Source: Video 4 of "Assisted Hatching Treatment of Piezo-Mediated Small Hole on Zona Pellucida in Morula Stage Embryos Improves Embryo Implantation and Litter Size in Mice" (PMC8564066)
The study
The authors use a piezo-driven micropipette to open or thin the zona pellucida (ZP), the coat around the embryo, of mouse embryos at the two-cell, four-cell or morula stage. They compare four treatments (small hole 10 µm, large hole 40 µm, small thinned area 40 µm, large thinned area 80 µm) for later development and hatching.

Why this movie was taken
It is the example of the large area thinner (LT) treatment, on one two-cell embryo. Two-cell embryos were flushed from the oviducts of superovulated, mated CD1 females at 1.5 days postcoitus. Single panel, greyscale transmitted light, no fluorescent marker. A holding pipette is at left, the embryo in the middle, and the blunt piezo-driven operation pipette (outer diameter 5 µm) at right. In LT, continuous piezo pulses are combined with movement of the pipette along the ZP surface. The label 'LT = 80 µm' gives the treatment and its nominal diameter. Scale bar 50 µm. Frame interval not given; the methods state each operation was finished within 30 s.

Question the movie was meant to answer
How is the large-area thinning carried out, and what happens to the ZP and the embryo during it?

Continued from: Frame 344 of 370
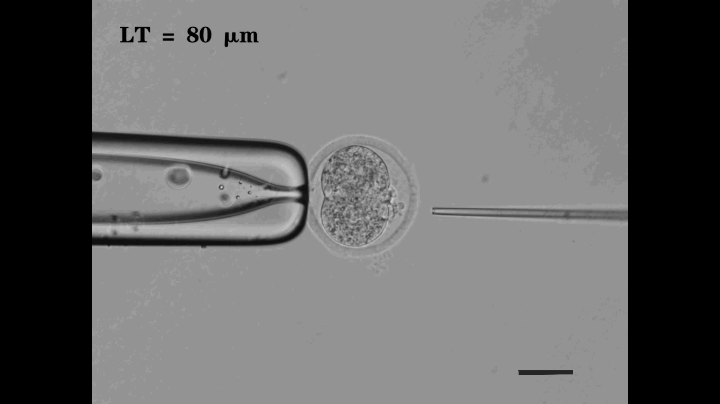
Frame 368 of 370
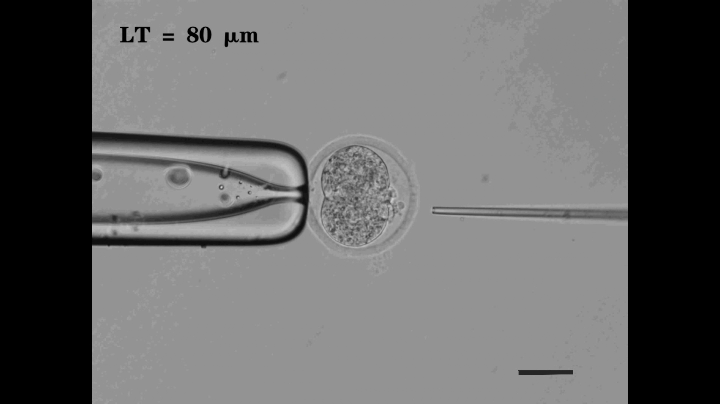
The embryo and its zona pellucida (ZP) do not visibly change, and the pipette now rests about 13 µm outside the coat. No second pass follows, so the treatment in this clip amounts to one stop-and-go sweep of about 77 µm, with one brief withdrawal that left no gap in the altered gel. With the tip still, the ZP stays round and closed, with no creep, swelling or late opening along the swept arc. Its pale, radially streaked texture persists unchanged, so the gel has been altered lastingly on this timescale, while the remaining network is stable. Any loss of thickness is at most about 1 µm.

The granular patch stays beside the coat near the end of the sweep. Because the distant free particle is also still, this quiet fluid cannot tell attached, frayed gel from resting debris. Both blastomeres keep smooth outlines and full volume, so their membranes show no sign of rupture. Whether the treatment eases hatching can only be judged days later, when a blastocyst expands against the coat.

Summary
The zona pellucida (ZP), a cross-linked glycoprotein gel, encloses two blastomeres and their perivitelline fluid, and a vibrating blunt tip should wear its outer face while the deeper network holds. At frame 1 the coat facing the tip is even and plain, apart from one small frayed step in its outer margin. The tip reaches its outer edge on one blastomere's flank by about frame 63 and slides along it. After a brief release near frame 141 it touches again, crosses the cleavage plane by frame 183, and follows the second blastomere's flank until about frame 335. Its path spans roughly 77 µm, always in the outermost 1–2 µm. From about frames 77–86 the gel turns paler and radially streaked as the tip arrives, and stays so; the coat on either side does not change. Specks appear in the perivitelline fluid from about frame 100, and granular material outside the coat from about frame 219. The tip withdraws by frame 338, and no second pass follows by frame 368. The ZP stays round and closed, and both blastomeres keep smooth outlines and full volume throughout.

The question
The movie answers much of this. It shows how the treatment is carried out: one stop-and-go sweep along the outer face, covering close to the nominal 80 µm (frames 63–335). It shows that the gel is altered lastingly and only along the swept arc (compare frames 1 and 368), including the few micrometres skipped near frame 141. It also shows that the coat is not pierced and the blastomeres are not visibly deformed or lysed. Thinning itself is slight: the outer margin lies about 0.5–1 µm further in around the cleavage plane and not measurably so lower down, near the limit of this single optical section. Piezo activity is not visible, and later development and hatching lie outside the clip.

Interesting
The streaks cross most of the coat's depth, although the tip stays in its outer layer. Mouse ZP fibrils run radially in the inner layer and along the surface in the outer one [PMC8391237], so vibration may bunch or part the inner fibrils; the treatment may then weaken the coat more than it thins it. A roughened surface could also change how the coat refracts light. A similar change confined to the swept arc is seen in the small-area movie of the same study. Confidence is high for the change, low for the cause. Polarised-light or electron microscopy, and indentation of treated and untreated arcs, would test it.

Granular material is barely visible beside the lower coat at frame 1, emerges at the tip near frame 219, gains a second patch near frame 307 and is obvious at frame 368. It is probably glycoprotein worn off the ZP, though debris gathered by stirring is possible. Confidence is moderate. Labelling the ZP with fluorescent lectin or ZP antibodies beforehand, with a pulses-off sweep as control, would test this.

The outermost furrow body creeps, then shifts about 3–4 µm between frames 218 and 242 and stays displaced, while the blastomeres and its neighbours hold still; specks appear in the same fluid. Vibration probably crosses the coat and stirs the perivitelline fluid, and the specks might be shed from the coat's inner face. Confidence is moderate for the movement, low for the cause. High-speed imaging with pulses on and off, at fixed focus, would decide.

